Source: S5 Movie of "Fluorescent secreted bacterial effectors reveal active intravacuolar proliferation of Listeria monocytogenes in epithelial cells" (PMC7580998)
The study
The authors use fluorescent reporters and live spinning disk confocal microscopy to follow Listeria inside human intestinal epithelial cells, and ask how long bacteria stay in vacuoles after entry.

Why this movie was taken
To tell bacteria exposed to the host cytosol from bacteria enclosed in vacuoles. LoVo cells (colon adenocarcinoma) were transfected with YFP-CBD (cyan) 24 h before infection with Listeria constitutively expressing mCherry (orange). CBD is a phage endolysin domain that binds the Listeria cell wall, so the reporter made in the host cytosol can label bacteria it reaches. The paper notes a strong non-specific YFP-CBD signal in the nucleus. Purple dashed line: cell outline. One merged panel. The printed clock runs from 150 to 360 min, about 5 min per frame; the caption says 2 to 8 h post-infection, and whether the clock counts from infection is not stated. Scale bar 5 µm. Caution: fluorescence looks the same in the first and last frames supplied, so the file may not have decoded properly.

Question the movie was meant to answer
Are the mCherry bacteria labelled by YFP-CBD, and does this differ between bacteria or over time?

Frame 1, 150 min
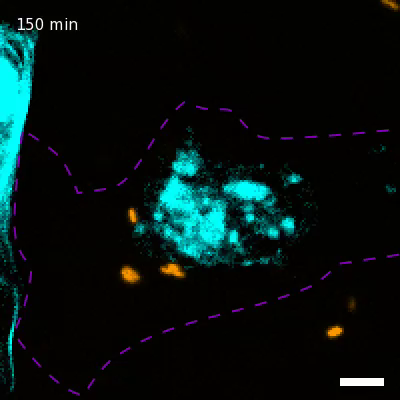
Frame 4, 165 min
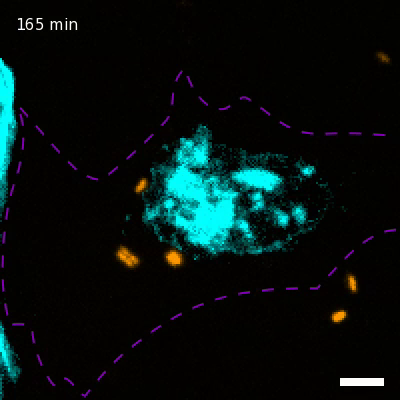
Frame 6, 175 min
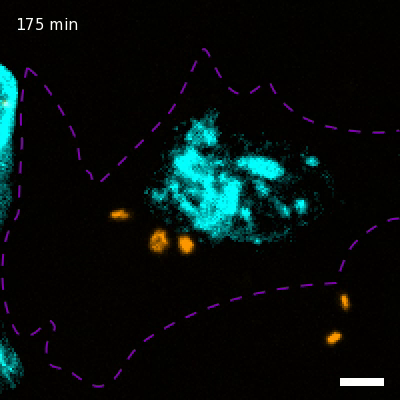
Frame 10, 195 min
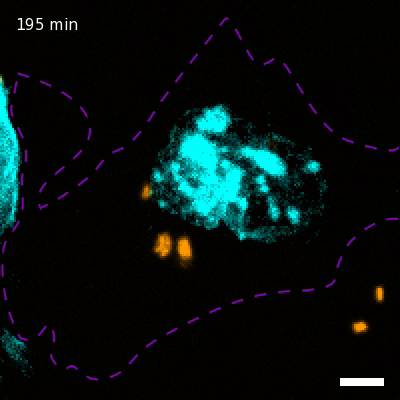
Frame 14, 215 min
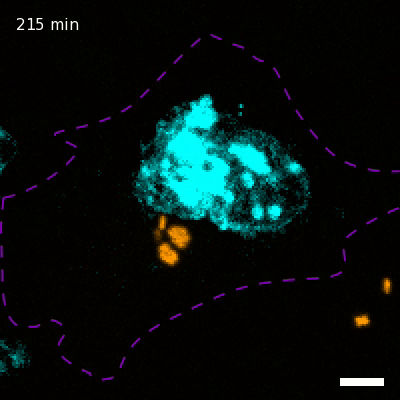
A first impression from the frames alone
Listeria appears to multiply for hours behind a barrier that excludes the cytosolic probe. Seen: two bodies 1.5 to 3 µm long grow into plump clusters without a YFP-CBD coat. The first yields about a dozen rods at 230 min. The second roughly doubles in area from 230 to 310 min, uncoated beside coated rods and cytosolic haze, and its dispersal at 310 to 315 min adds about sixteen rods to the count. Established: the vacuole is usually described as a short stage before fast cytosolic growth. Inference: in these epithelial cells a vacuole can be a replication niche. The rod yield at release supports multiplication, not only swelling. One cell, no membrane marker.

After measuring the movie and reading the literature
Listeria multiply inside vacuoles before bursting into cytosol
In one gut epithelial cell, two of two tight packets of Listeria that a cytosolic probe does not coat grew for 75 to 160 minutes and then broke up abruptly into separate bacteria, which is the main result of the source paper.

What cannot be tested here comes first: the movie has no membrane marker, no 3D data and no mutant, so the vacuole itself and the cause of its rupture are inferred, with the paper's help. What is seen is that 2 of 2 packed clusters in one cell grew, stayed uncoated and then dispersed.

Cluster A doubled in projected area between 150 and 225 min and broke up within one 5 min interval. Cluster B grew from about 2.1 to 5.6-6.3 µm² by 295-300 min and was gone at 315 min. The growth holds at four thresholds. From 230 min on, the clean growth of B is 1.55 to 1.75-fold; the reader's doubling depends on frames where rods touch it. Rod-like peaks rose by 11 at the first dispersal and by 11 to 22 at the second, where overlap blurs the count. From 230 to 300 min the rim of B had a median cyan of 0-4, while rods beside it reached 56-116 from 270 min.

Some measurements weaken the reading. Cluster A dimmed until 180 min as it enlarged, which swelling could cause, although its brightness recovered and its integrated signal doubled. The first released rods gained coat slowly and unevenly, 6 of 17 peaks at first and 2 of 13 at 245 min. Lack of coat before the first rupture is therefore weak evidence alone; the uncoated rim of B beside coated rods is the stronger part. Co-movement with the nucleus was weak. An uncoated object outside the outline did not grow, so growth is not a display effect. Frame 43 repeats frame 1's fluorescence but lies outside the claim.

S3 and S4 Movies, 2 of 2 opened, also show a cluster that grows and disperses, and S4 contains a second body that does not grow. They lack the YFP-CBD probe.

The paper supplies the missing tests in other cells: a doubling time of 102 min in eSLAPs against 96 min in the cytosol, no growth without listeriolysin O, LC3 on 63 of 63 and LAMP1 on 33 of 41 vacuoles. Fig 5A shows this very cell with both vacuoles marked, S11A Fig plots the probe around the first rupture and reports 11 released bacteria, and Fig 6 draws the model. A later macrophage study cites the result.

The reader was right apart from small overstatements, but rediscovered the paper's headline. The two ruptures about 85 min apart are the only detail the text does not stress, and one pair, already displayed in Fig 5A, establishes nothing new.

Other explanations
1. Swelling or reorientation of a fixed number of bacteria. For: A dims from 185 to 162 as it enlarges up to 180 min. Against: dimming reverses, integrated signal doubles (A) and triples (B), at least 11 new rod peaks follow rupture. No 3D count possible here. About 3%. 2. Clusters in the cytosol, packed so that probe cannot enter. For: coating is slow and cytosolic probe is faint before about 220 min. Against: the outer rim of B stays at median 0-4 while nearby rods reach 56-116, and the paper finds LC3 on all 63 scored vacuoles. About 2%. 3. Recapture of cytosolic bacteria (LisCV or autophagy): they should carry coat already; the paper uses this argument, though slow coating weakens it slightly at early times. About 2%. 4. Extracellular microcolony: the rods spread inside the outline and gain a host-made probe; co-movement with the nucleus is only weak. Under 1%. 5. Decoding artefact: only frame 43 repeats.

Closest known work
Nearest: PMC7580998 (source, opened): same cell, same two vacuoles, same conclusion; nothing is left as new in the main claim. PMC8746789 (opened at passages): cites the source for eSLAPs with 102 min generation time and describes replication-permissive vacuoles in macrophages under PrfA inhibition; differs in host cell and in eventual elimination. PMC5962784 (review, opened at passages): before the source, describes SLAPs in macrophages and LisCVs in epithelial cells as slow or non-replicative; differs in growth and, for LisCVs, in origin after a cytosolic stage. PMC5708623 (LisCV paper): opening of the abstract seen in search only, not opened.

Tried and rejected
Simple threshold merged the clusters in frames 8-9, 11 and 16 and merged B with rods later; replaced by opening plus watershed and repeated at four thresholds. In frame 13 cluster A was merged with the nearby rod and was left out of the fit. Connected-component rod counts missed touching rods; Laplacian peaks were used instead. Integrated signal across rupture was not used as a bacterial count, because projection hides stacked bacteria. Sphere-based doubling times were computed and not trusted. Co-movement with the nucleus was tested as evidence of an intracellular position and was too weak to use. My earlier statement that brightness does not fall as clusters grow was wrong for A up to 180 min and has been corrected.

